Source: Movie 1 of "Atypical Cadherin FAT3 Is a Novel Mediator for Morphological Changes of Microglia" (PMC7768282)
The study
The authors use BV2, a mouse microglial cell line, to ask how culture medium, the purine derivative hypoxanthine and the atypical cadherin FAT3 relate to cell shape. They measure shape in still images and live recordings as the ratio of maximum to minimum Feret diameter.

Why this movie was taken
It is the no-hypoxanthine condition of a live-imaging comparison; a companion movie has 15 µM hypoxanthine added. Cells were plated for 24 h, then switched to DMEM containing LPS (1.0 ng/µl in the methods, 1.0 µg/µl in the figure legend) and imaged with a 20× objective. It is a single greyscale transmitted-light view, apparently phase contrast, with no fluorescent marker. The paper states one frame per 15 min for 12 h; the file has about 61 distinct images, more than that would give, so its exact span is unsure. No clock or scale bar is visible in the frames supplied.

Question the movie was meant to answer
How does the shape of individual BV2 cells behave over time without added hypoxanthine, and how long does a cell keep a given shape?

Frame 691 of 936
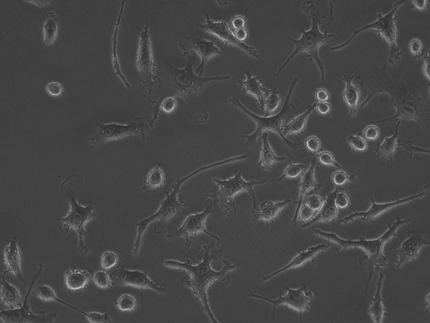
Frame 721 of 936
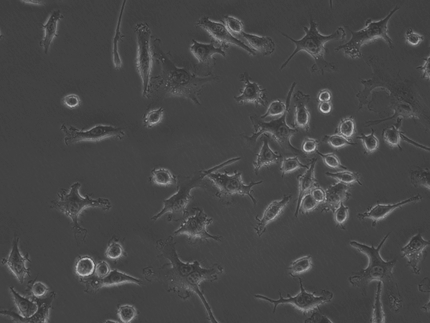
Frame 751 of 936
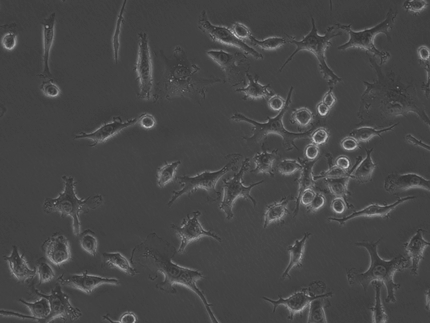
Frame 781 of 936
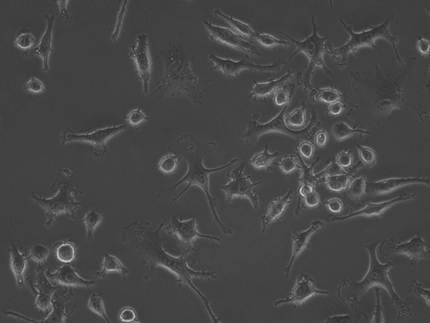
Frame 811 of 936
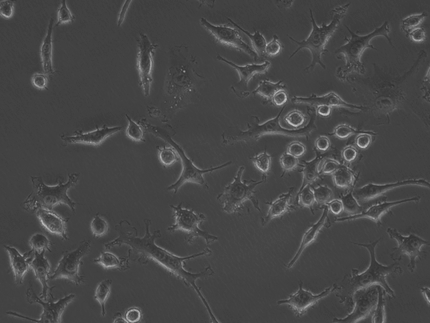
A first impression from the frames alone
A flat star-shaped cell surrounds a living round neighbour for several images, and the neighbour later leaves. Seen: at 751 the round cell lies in a smooth cup of the star-shaped cell. At 781-841 its halo lies inside a larger, nearly closed outline, and its own edge changes from round to lens or teardrop shaped. By 901 it is a bright sphere, and by 931 it has probably moved out. Notes favoured overlap, but enclosure lasting at least three images followed by apparently intact exit also fits an incomplete phagocytic cup, transient cell-in-cell contact, or a cell crawling over a thin lamella. Established: microglia can form phagocytic cups, and activated microglia can engulf viable cells. Inference: this may be sampling or failed engulfment of a sister-line cell. Phase contrast cannot tell above, below or inside.

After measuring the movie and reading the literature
A round cell rests in a neighbour's bay
In one event, a round microglial cell sits for about 75 minutes in a curved bay of a flat star-shaped neighbour and then appears to move out, probably ordinary side-by-side contact, although these images cannot rule out that it was briefly covered.

Enclosure could not be tested properly: there is no depth information, and two automatic outline measures failed their own controls. The first gave high scores to isolated cells; the recalibrated one missed the wall that is plainly visible. What follows concerns one event in one movie, read largely by eye.

The movie holds 32 separate images, taken as 15 min apart because Fig. 4A seems to match its opening. In 6 of 6 images from 751 to 901, about 75 min, a round or lens-shaped BV2 cell lies in a bay of a flat star-shaped neighbour. Its rim brightens and it is rounder by 901, and no damage is seen. At 931 a round cell is 7-10 px higher and the bay remains. It is probably the same cell, since the other round cells at 901 have their own plausible partners, but the link is a single unmarked step.

The bay is open on one side in 3 of 6 images (751, 871, 901) and probably at 781. At 811 and 841, the most ring-like images, another cell or its halo crosses the top and the outline cannot be read. Two measurements do not favour an open bay: ridge strength at the top equals the wall at 841, and 4 of 6 patches in the gap are brighter when occupied than later at the same place. Neither is decisive, because an obviously open image (751) gives nearly equal ridge values and the bay shifts between images.

I favour ordinary side-by-side contact (75%). The same cell has other concave edges, some empty and one holding another cell at 691-721, and looser contacts occur in the hypoxanthine movie. Concave arcs held by edge tension are established in U2OS cells (PMC8391736); that this shapes the bay here is untested. Rivals are a cell over or under a thin lamella (14%), an incomplete phagocytic cup (7%), cell-in-cell with escape (2%; known in tumour cells, PMC7563411) and the round cell's own skirt (2%).

The passages read in the source paper treat these movies only for elongation, and Fig. 4A ends at 180 min, before the event. The closest BV2 film found, PMC5145874, analyses shape only in the passages read. What is left is one example of a lodged cell that seems to leave, of low interest. Labelled cells in confocal sections every 1-2 min would decide between contact, overlap and a cup.

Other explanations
1. Round cell on, under or crawling over a thin lamella, about 14%. For: textured flat lamella beside it at 811-871; brighter gap in 4 of 6 patches; overlap occurs in Movie 2 (1141, 1171). Against: a gap separates the two cells by eye, unlike those overlaps.
2. Incomplete phagocytic cup, about 7%. For: LPS-treated microglial line; close fit at 811-841; an open cup need not close. Against: other bays are empty, no uptake or damage is seen, and Fc-gamma cups in macrophages form in 2-3 min (PMC7948798, abstract only), though slower cups are possible. Needs an actin or membrane reporter: not available.
3. Transient cell-in-cell with escape, about 2%. For: escape is known in entosis (PMC7563411). Against: open outline in at least 3 of 6 images, no vacuole or crescent nucleus seen.
4. The outer contour is the round cell's own skirt, about 2%. Against: it is continuous with the star cell's arms and remains at 931.
5. Splice or repeat artefact: rejected; each block is a distinct image.

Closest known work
Nearest opened: PMC8391736 (passages), concave circular edge arcs between adhesion sites in U2OS cells from line and surface tension; similar geometry, no neighbour in the bay.
PMC5145874 (opened, passages): BV2 with LPS filmed every 10 min for 24 h, shape only; no such contact in the passages read.
PMC5624876 (opened, passages): entosis in A431/MCF7, outer cell's flattened protrusion encircles the inner cell, release in some cases; real enclosure, epithelial tumour cells.
PMC7563411 (opened, passages): review, inner cell can escape intact.
PMC11524473 (opened, passages): zebrafish microglia cannibalise microglial debris; dead targets.
PMC3481398, PMC5458330, PMC4568951, PMC7948798: abstract openings only; phagocytosis of viable or stressed neurons, other cells or red cells.
Left as new: only one example of a BV2 cell lodged in a sister cell's bay and apparently leaving.

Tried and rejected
Ridge coverage score, 922 detections in this movie and 1571 in Movie 2: failed its negative control, isolated cells scored 327-345 deg. Recalibrated on 37 and 63 isolated cells: failed its positive control, the visible wall scored 0 deg in 7 of 7 images. So no rarity or closure angle is claimed. Gap brightness: confounded; my earlier statement that the emptied bay explains it is withdrawn, as it used a different patch. Circle fits of the wall: unstable, 8-38 px. 'About 61 distinct images': 32 found. Searches gave no direct match in titles and openings.

